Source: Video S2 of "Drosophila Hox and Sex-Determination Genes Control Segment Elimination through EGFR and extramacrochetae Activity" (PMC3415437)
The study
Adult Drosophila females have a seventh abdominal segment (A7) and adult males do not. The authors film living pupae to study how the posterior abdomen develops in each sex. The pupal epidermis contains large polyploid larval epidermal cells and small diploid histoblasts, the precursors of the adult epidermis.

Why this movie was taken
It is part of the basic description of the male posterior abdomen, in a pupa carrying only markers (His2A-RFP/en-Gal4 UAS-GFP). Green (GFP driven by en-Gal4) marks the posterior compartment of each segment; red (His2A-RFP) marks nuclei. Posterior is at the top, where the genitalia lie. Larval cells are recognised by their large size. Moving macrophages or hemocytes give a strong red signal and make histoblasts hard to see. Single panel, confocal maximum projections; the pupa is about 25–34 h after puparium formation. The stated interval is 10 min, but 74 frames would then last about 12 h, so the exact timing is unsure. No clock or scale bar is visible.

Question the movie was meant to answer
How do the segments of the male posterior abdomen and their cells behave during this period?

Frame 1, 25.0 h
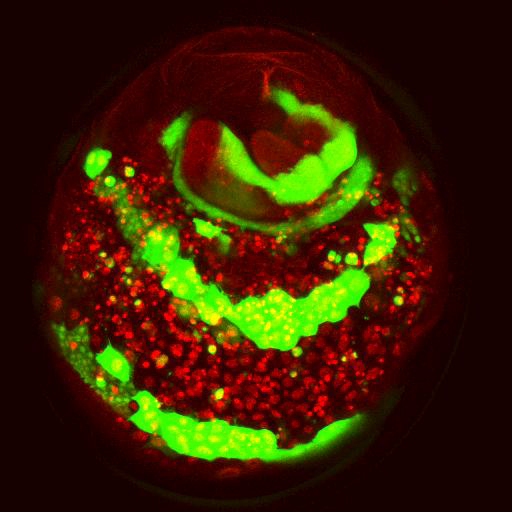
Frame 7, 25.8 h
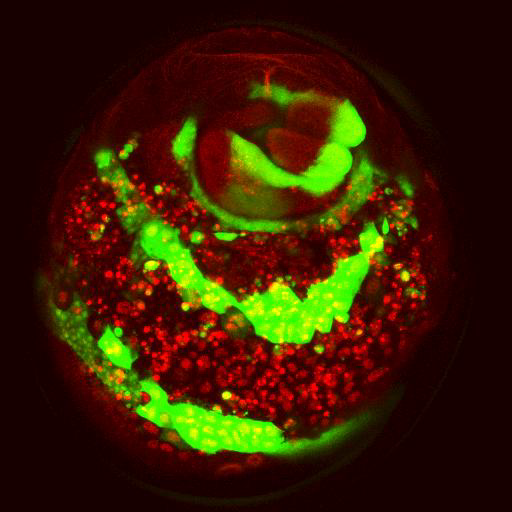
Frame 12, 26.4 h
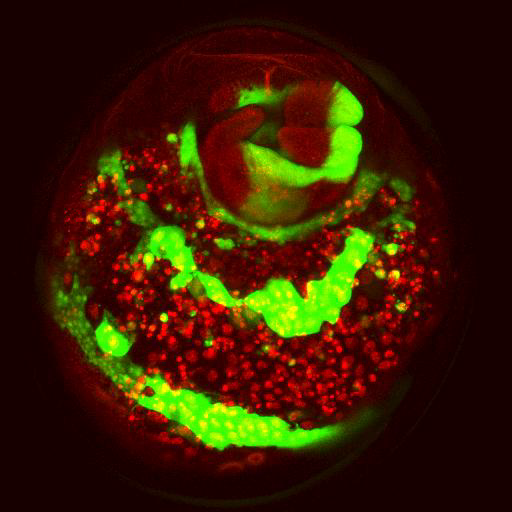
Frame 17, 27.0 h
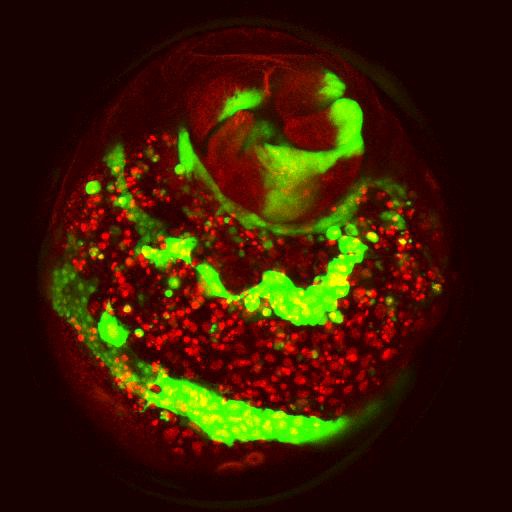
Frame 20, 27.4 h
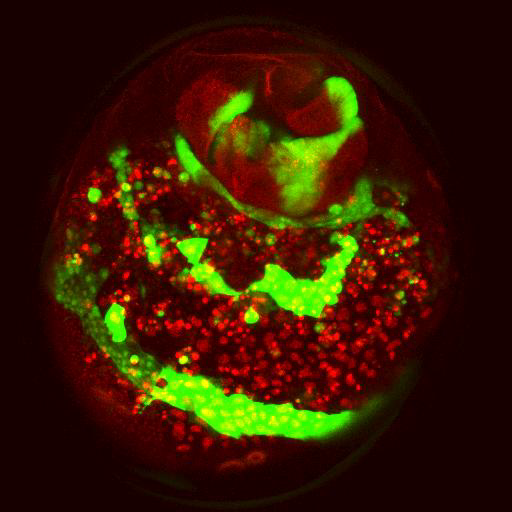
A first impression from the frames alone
The anterior larval band travels toward the genitalia throughout, fastest after the posterior band is gone and rotation has slowed. Seen: the band moves toward the genitalia from 25.0 h, keeps moving while the posterior band fragments, and moves fastest at about 32.6-33.8 h. By then few large nuclei remain between band and genitalia, rotation is slow and the outer arc hardly moves. Inference: intact posterior-band cells and fast rotation are not needed to pull it at that stage. Known: larval epidermal cells of more anterior abdominal segments can crawl toward the posterior using basal protrusions, so active crawling should be added to the notes' two options (tissue contraction, pushing by histoblasts). In a male this motion would bring A6p against the genitalia and close the A7 territory, so its driver bears on how the segment is lost. A roll or tilt of the pupa could add to the displacement.

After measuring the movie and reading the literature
Last larval cell band slides toward the genitalia
In one filmed male fly pupa, the band of larval skin cells at the back of abdominal segment 6 slides about a quarter of the field toward the genitalia, trailing threads whose ends stay fixed behind it; this fits crawling already described for larval cells in other segments, but being pulled by the shrinking segment 7 was not tested and is not excluded.

What drives this movement was not tested. The movie has no cuts, LEC-specific block or leading-edge marker, and the one available comparison, A6 flow with and without myosin inhibition in A7 (S7, S8), gave no usable signal. All numbers below come from one band in one male.

The movie begins with two GFP bands across the male abdomen, A7p near the genitalia and A6p further forward (labels in Figure 2A). The first reader said A6p travels toward the genitalia throughout, fastest at the end, and proposed crawling.

The movement is real. Leading and rear edges advance 121 and 110 pixels in a 512-pixel field, and nuclei in the band go the same way. Fine GFP threads are drawn out behind. In 3 of 3 that I followed, the tip stayed within about three pixels of its mean for 9-18 frames while the rear edge moved 13-33 pixels away, after which the tips also moved. Cuticle loops are still after frame 24. The band thus slides over something fixed; an early tilt remains possible.

The acceleration is weaker. Both edges are faster in frames 62-73 than before, but correction for curvature can nearly remove this, nuclear tracks do not confirm it (n=14 early, n=4 late), and nuclear correlation is higher just before the end. Relative to the genital arc, closing is not fastest late. Movement does continue while A7p disintegrates, and it does not follow rotation.

Nor is there a clean repeat, 0 of 5 other movies. In S3 the larval ridge moves posteriorly, but A5p shifts with it at first, and no clear threads are seen.

The likely mechanism is known. Larval cells in A2-A3 crawl posteriorly, most near the midline, with apical (not basal) lamellipodia and apically attached retraction fibres (PMC3314956), and need neighbours to make space (PMC7132776). I infer ordinary migration into space left by dying A7 cells, about 60% as a substantial contributor. Traction by shrinking A7 cells is the main rival, about 30%: pulled adherent cells would also leave threads, and no leading lamellipodium was resolved.

The source paper says A6 cells seem to move backwards as a result of A7 elimination, at 36-45 h; Figure 2A shows the earlier shift. Figures 4 and S2 do not measure it. I found no threads or crawling mentioned. What is left as new is a known behaviour in A6p of one male beside a vanishing segment.

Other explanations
1. Passive pulling by constricting and delaminating A7 LECs ahead (about 30% as main driver). For: A7 cells vanish at the same time; flow just ahead of the band is similar, 1.0-2.0 px/frame (contaminated by macrophages); the source treats the later A6 shift as a result of A7 loss. Against: nothing decisive; it can act together with crawling.
2. Pushing from behind by A6 histoblasts or A6a cells (about 5%). Against: midline tissue behind moves more slowly, and thin threads span the rear margin. Lateral histoblasts were not tracked.
3. Whole-pupa roll or tilt (below 5% as main cause). Against: thread tips fixed in frames 43-70, cuticle loops still after frame 24. For: loops shift about 6 px early.
4. Foreshortening at the curved edge: may explain much of the apparent acceleration, not the movement.
5. Pull by genital rotation: against, rotation is fastest in frames 13-36 and slow when the edges are fastest. One pupa, correlation only.
6. Spread of the marker by de novo en expression in A7a (noted in the source): cannot move the rear edge or the nuclei, but could add to the leading edge.

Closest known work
PMC3314956 (nearest; passages read), Bischoff 2012. Same: LECs migrate posteriorly, strongest near the midline, including hh-Gal4-marked posterior compartment cells, with rear retraction fibres attached apically. Differs: segments A2-A3, posterior phase to about 28 h then dorsal; no vanishing neighbour. Left as new: only the same kind of movement and threads seen in A6p of 1 male next to a vanishing segment, continuing to about 34 h.
PMC7132776 (passages read): LEC migration in A2, actin foci at the back, neighbours must make space. No A6 or A7.
PMC3415437 (source; passages read): posterior A6p shift as a consequence of A7 elimination, unmeasured, no crawling.
PMC4682055 (search listing only): autonomous movement of cells around the rotating genitalia; not A6p.

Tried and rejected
Whole-field drift (cuticle marks). Arc tracking in a check picked up other green objects; replaced in a check. PIV of red nuclei in S7 (MbsN300 in A7) and S8 (control) to ask whether A6 still moves when A7 contraction is blocked: correlations mostly below 0.3, inconsistent directions, no conclusion. Automatic ridge following in S3, S12, S13 jumped between structures, so only kymographs were used. Leading-edge lamellipodia sought at 3x gain: not resolvable. Trailing threads sought in S3: none clear. Nuclear tracks as a test of late acceleration: too few to confirm. Red flow far ahead of the band mixes with macrophages and was not relied on. No physical speeds: no scale bar, timing unsure.

